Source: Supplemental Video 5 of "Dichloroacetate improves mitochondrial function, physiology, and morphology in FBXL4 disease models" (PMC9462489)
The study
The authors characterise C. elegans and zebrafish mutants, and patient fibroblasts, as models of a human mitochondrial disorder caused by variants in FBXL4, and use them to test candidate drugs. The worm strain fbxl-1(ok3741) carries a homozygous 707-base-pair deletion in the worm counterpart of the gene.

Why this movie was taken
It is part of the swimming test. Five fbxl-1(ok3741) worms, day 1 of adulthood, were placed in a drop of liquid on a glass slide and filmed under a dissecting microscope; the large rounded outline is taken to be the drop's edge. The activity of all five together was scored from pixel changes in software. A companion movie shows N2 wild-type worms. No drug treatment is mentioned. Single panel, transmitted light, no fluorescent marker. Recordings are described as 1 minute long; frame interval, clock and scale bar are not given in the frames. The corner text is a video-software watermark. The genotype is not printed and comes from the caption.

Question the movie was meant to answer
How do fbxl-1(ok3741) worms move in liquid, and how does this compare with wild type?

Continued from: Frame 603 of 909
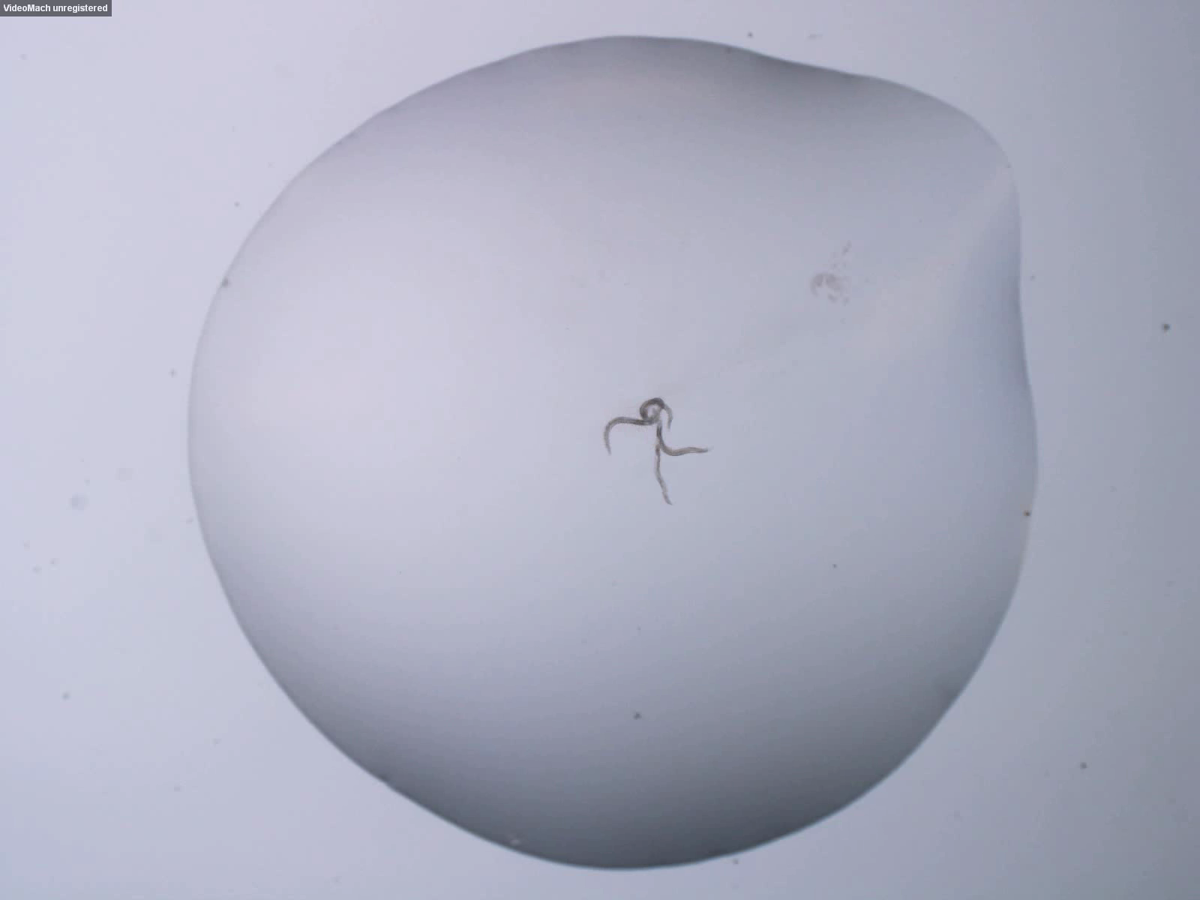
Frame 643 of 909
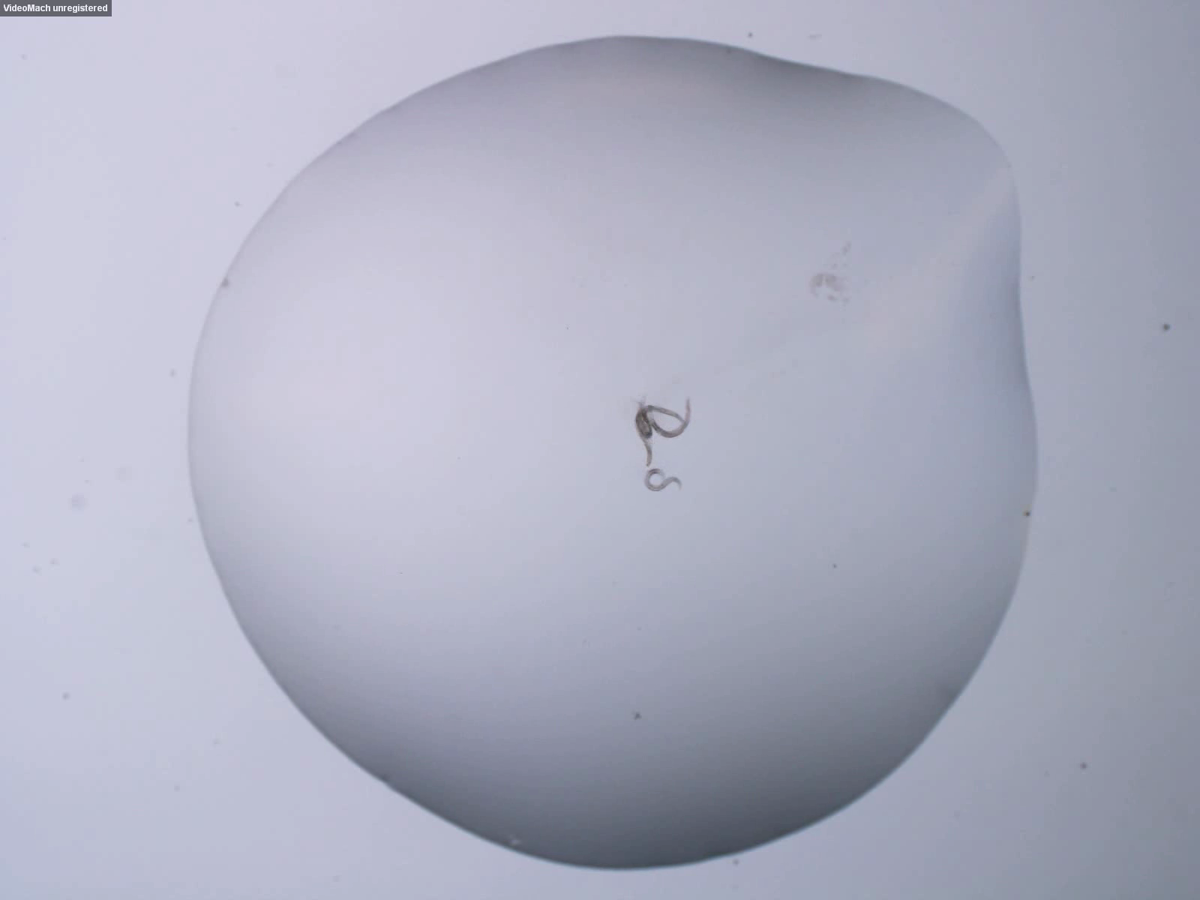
The lower fbxl-1(ok3741) worm comes free of the tangle over about two and a half seconds and closes into a ring. Its far end hooks, and the bend deepens steadily toward the same side for over a second, while the tip beyond curves the opposite way. A wild-type swimmer in the companion movie would pass through two or more full cycles in that time. No reversal occurs on the way, so this is one slow half-stroke carried too far. A neighbour's end lies close as the ring closes but does not wrap it, so the ring belongs to one worm, although touch could have helped trigger it.

The opposite bend at the tip suggests that the motor circuit has already begun the next half-cycle there while strong contraction persists farther along the body. A slow wave, or delayed relaxation by the GABA neurons, could produce this; the movie cannot tell which, nor show that the deletion causes it.

The remaining worms keep bending: their upper ring opens into arches, re-forms as stacked loops, then packs into a dense knot. Muscle drive persists without clear fatigue.

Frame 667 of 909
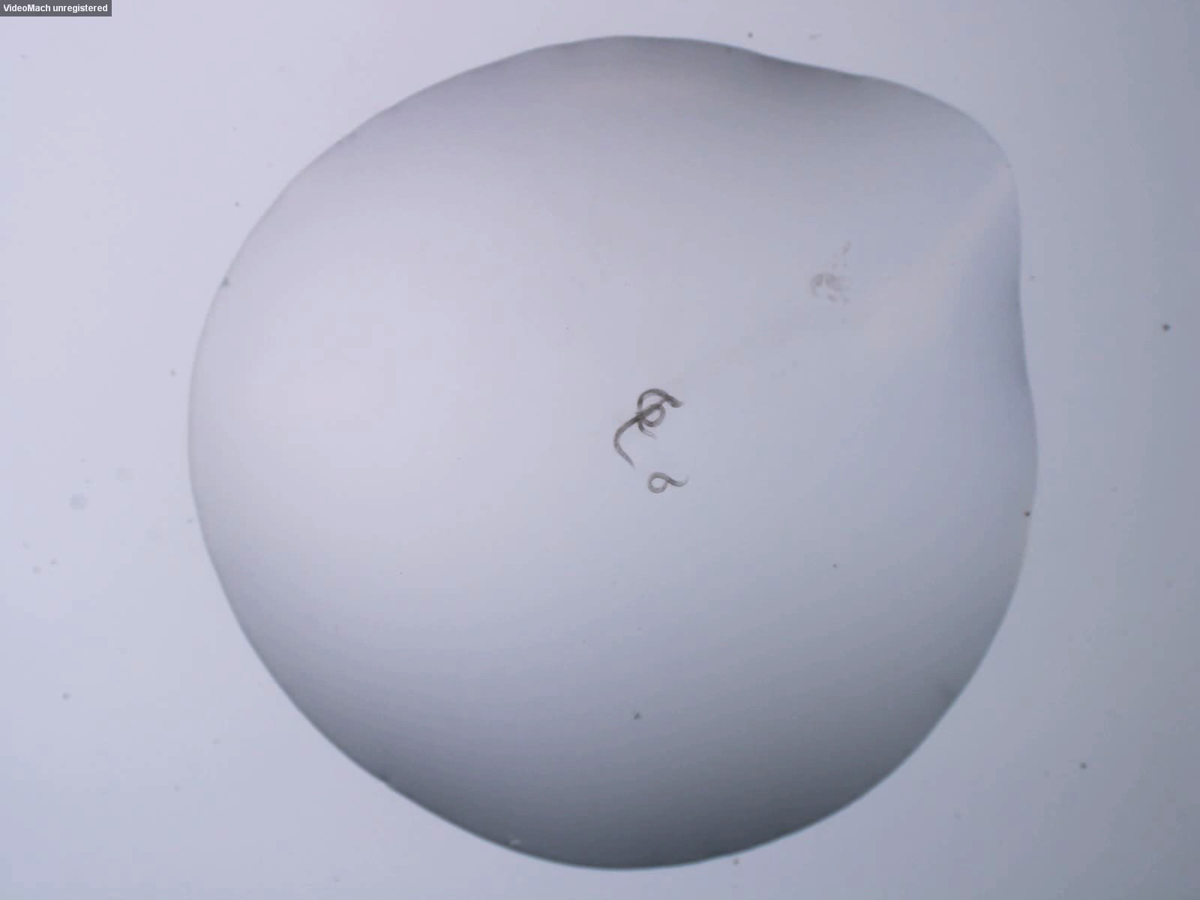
The free fbxl-1(ok3741) worm holds a tight coil for roughly another 1.6 seconds, while its neighbours keep changing bends. The ring never opens between moments, so fast repeated strokes are excluded: part of its body wall stays contracted on one side through what would be three or more wild-type cycles. Wild-type swimmers in the companion movie also curl into rings, but most reopen within about 0.4 second and none stays closed beyond about 0.7 second, so the unusual feature is the duration, not the coil itself. Delayed switching between motor neurons or slow muscle relaxation could hold it. The worm is not locked, though: its free end shortens as the coil tightens, points to different sides, then lengthens again as the coil eases.

This worm barely travels despite having no neighbour in contact, so entanglement does not explain all the lack of progress; coiling itself also yields little thrust.

The others pass from a dense knot through paired loops to an arch over a central ring, with one body reaching outward in a broad curve. Their muscle drive persists, so the coil is not a group-wide failure.

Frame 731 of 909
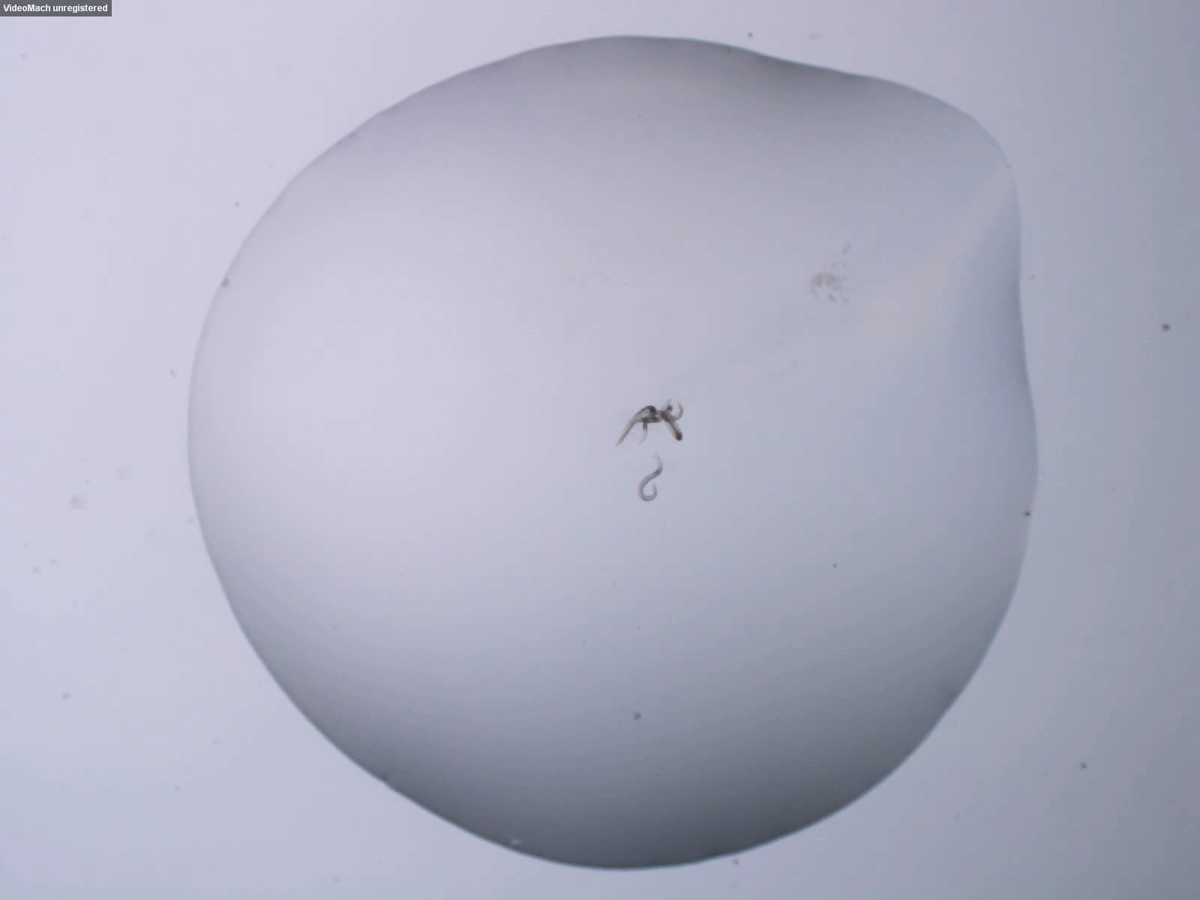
The free fbxl-1(ok3741) worm releases its coil and resumes bending, so its neuromuscular circuit can still end a prolonged one-sided contraction. The ring remains closed for about the first 0.9 second of this four-second interval, then opens into an S within roughly the next half second. Counting from when it closed, the coil lasted about two and a half seconds, several times longer than any wild-type ring in the companion movie. This rules out permanent contracture and points to a temporary delay in motor switching or muscle relaxation. The worm then bends into a deep C and keeps it for about a second and a half, nearly closing again, before ending in an S with its largest bend on the other side. Its alternation is therefore slow even outside the coil. It turns but gains little ground, though still unhindered.

The outer worm of the group also winds into a tight ring, which is open again about half a second later, within the wild-type range. Coiling is therefore not peculiar to one animal, but long coils may be. The remaining worms stretch into a loose chain, then gather into a compact knot, so muscle drive persists without clear fatigue.

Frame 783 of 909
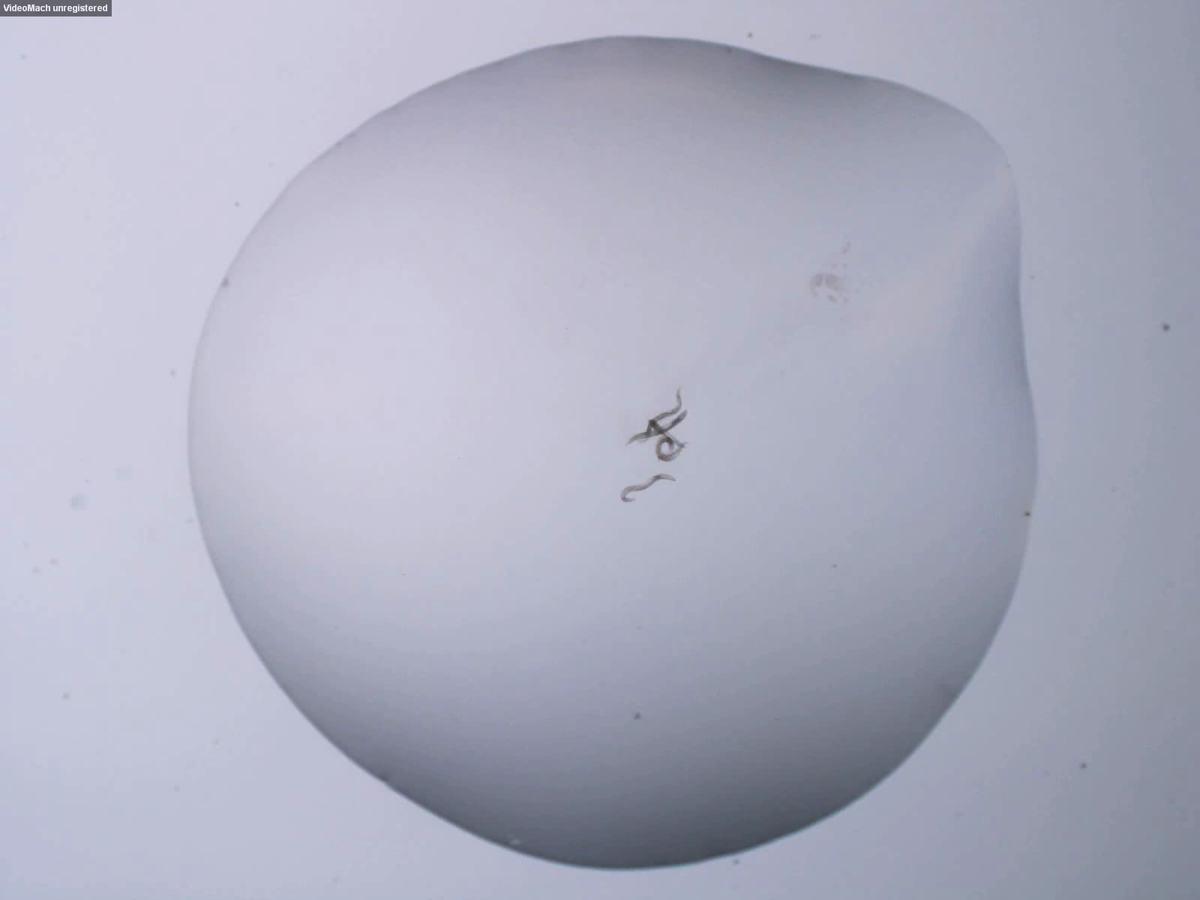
The free fbxl-1(ok3741) worm coils again without a neighbour holding it, so its earlier coil was not a single accident. It closes from an S into a ring within about 0.6 second, tightens until no free end shows, and stays closed for about 1.3 seconds. One end then swings outward while a loop remains, and the body opens into a shallow S. The movement is continuous, with no extra strokes hidden inside it. This coil is about half as long as the last but still roughly twice the longest wild-type ring in the companion movie. Its return suggests that the motor circuit intermittently lets one side's contraction outlast the switch. In other work, curling in liquid becomes commoner as worms age (PMC4102393), and the wild-type companions also curl briefly, so curling alone is not a mutant sign.

After release, the worm makes a broad C that changes little for about half a second, then an S with one hooked end, yet gains little ground. Its neighbours spread from a knot into a star and end with a ring at the group's edge, which could be one curled worm or crossing bodies. Strong bends continue without clear fatigue.

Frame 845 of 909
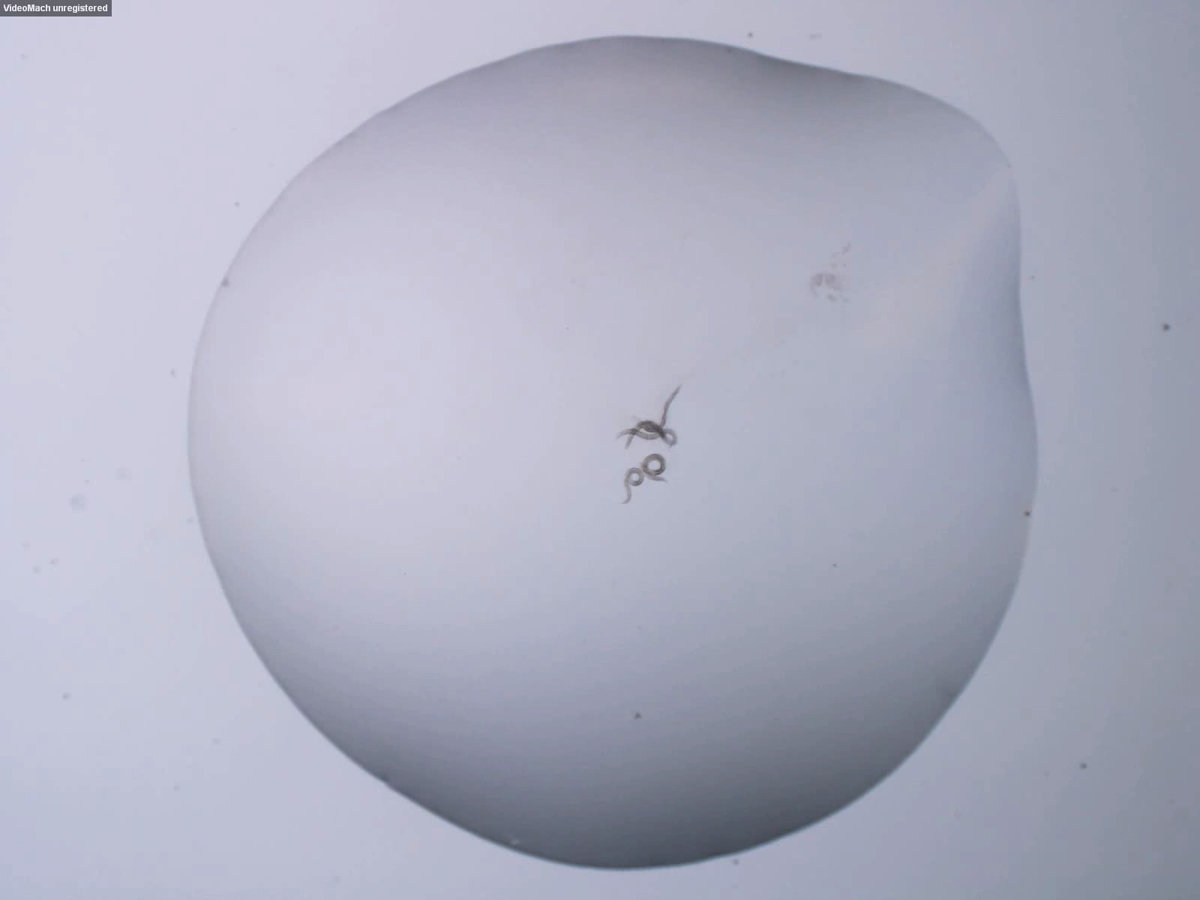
A second fbxl-1(ok3741) worm leaves the tangle and, about four seconds on, both separated worms coil. The ring at the group's edge is present for nearly the first second, then opens as a body extends toward the free worm, so it was probably one self-curled animal rather than crossing bodies. This worm makes a deep C, then an S beside the free swimmer, and arches back toward the group. Within about the last 0.7 second both worms go from open bends to rings, each with a free end, so the animals can still switch into strong one-sided contraction.

Coiling is therefore not confined to one worm, which fits a shared tendency to let one side's contraction run on, though contact between the two could have helped trigger it.

In the remaining group, bodies still loop and arch, but the upper worm, on the side away from the separated pair, almost stops. Its free tip hardly shifts through the interval and its exposed part only unbends slowly to nearly straight, over a time in which a wild-type swimmer would complete eight or more cycles. It may be held at its crossing or poorly driven. The others' strong contraction shows no group-wide fatigue.

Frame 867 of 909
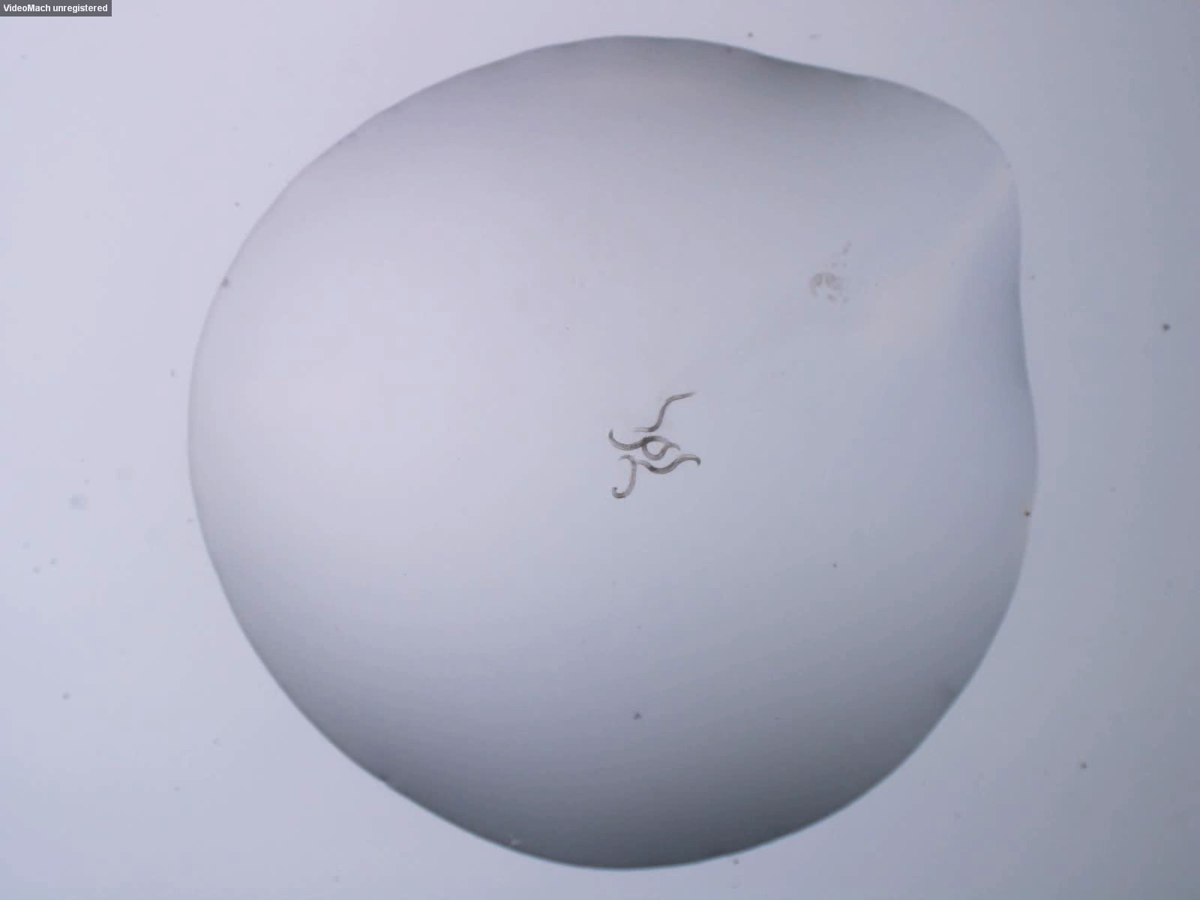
Both coiled fbxl-1(ok3741) worms release within about a second, so their motor circuits again end the one-sided contraction unaided. The second worm opens first, stretching out within about half a second and later forming a shallow wave; the free worm keeps a loop slightly longer, goes nearly straight, then bends into a J. Their different timing suggests that each worm's own circuit sets the release, even if contact helped trigger coiling.

The upper worm stays nearly inactive. Its exposed part tilts as the bodies around its crossing pull apart, leaving a shallow S in view almost clear of the others, and then keeps that S unchanged for about the last half second, one wild-type cycle. The tilt coincides with the neighbours' movement, so it is probably mostly passive, and the worm's own bending remains slow or paused.

With the bodies spread, five worms can now plausibly be traced, and the central eye-shaped opening is probably two crossing.

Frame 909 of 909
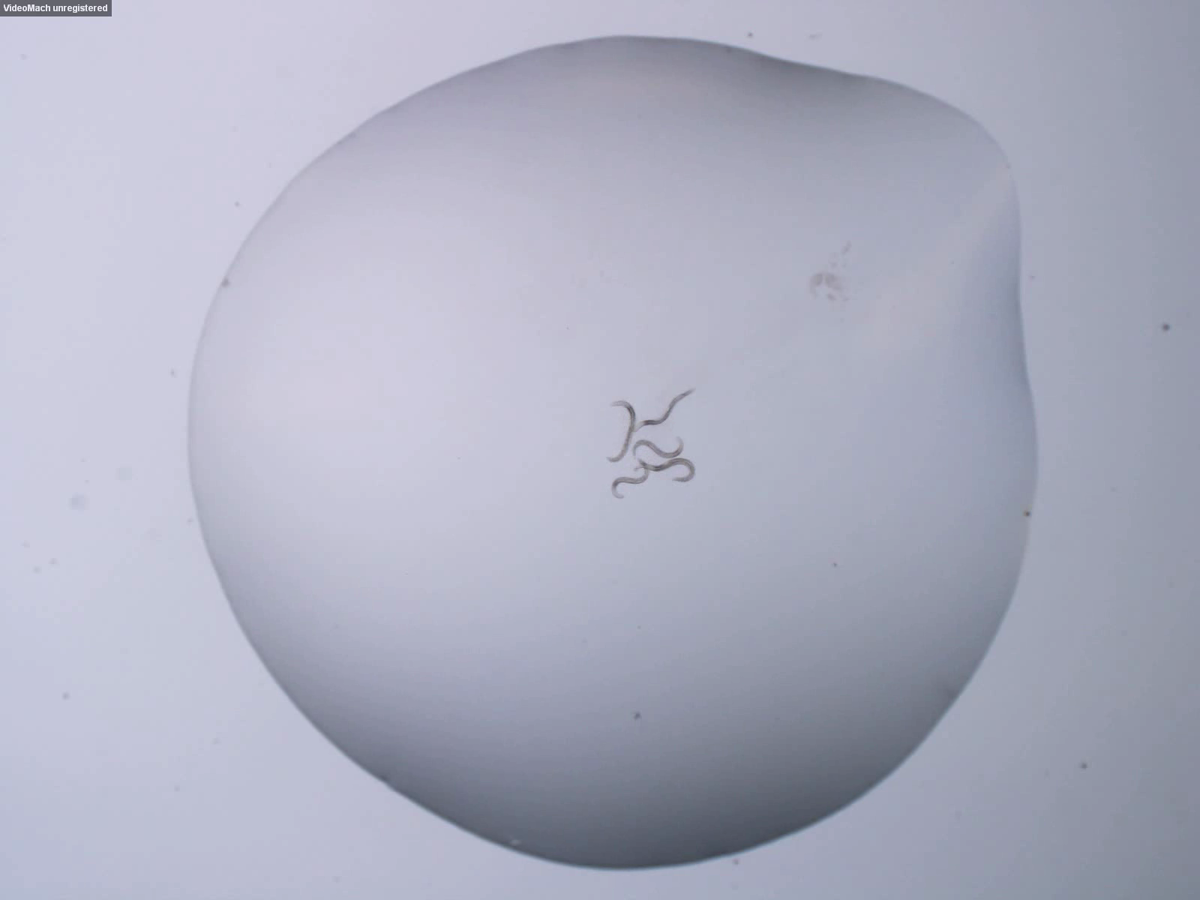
One fbxl-1(ok3741) worm, the upper one, has nearly stopped bending while its neighbours keep going. It holds almost the same shallow S for about 2.8 seconds, extending the hold seen just before, with only a slow drift of its free end. Strokes caught at one phase are excluded, because the posture persists through every closely spaced moment. In other work, young adult wild-type worms swim continuously for about 90 minutes before resting bouts begin (PMC5385602), and the wild-type worms in the companion movie beat throughout their minute, so this may reflect low motor drive or limited energy, though touch from a neighbour could also pause it.

That neighbour hooks, folds and winds into a compact ring, present for about half a second, then opens into a long arch. This coil is no longer than wild-type ones and reverses. The other three reshape their S and C bends slowly and gain little ground. Output ends uneven: strong contraction, slow alternation, a brief coil and one paused worm. Beside wild type, the slowness and the pause stand out, although one recording of each genotype cannot prove that the deletion causes them.

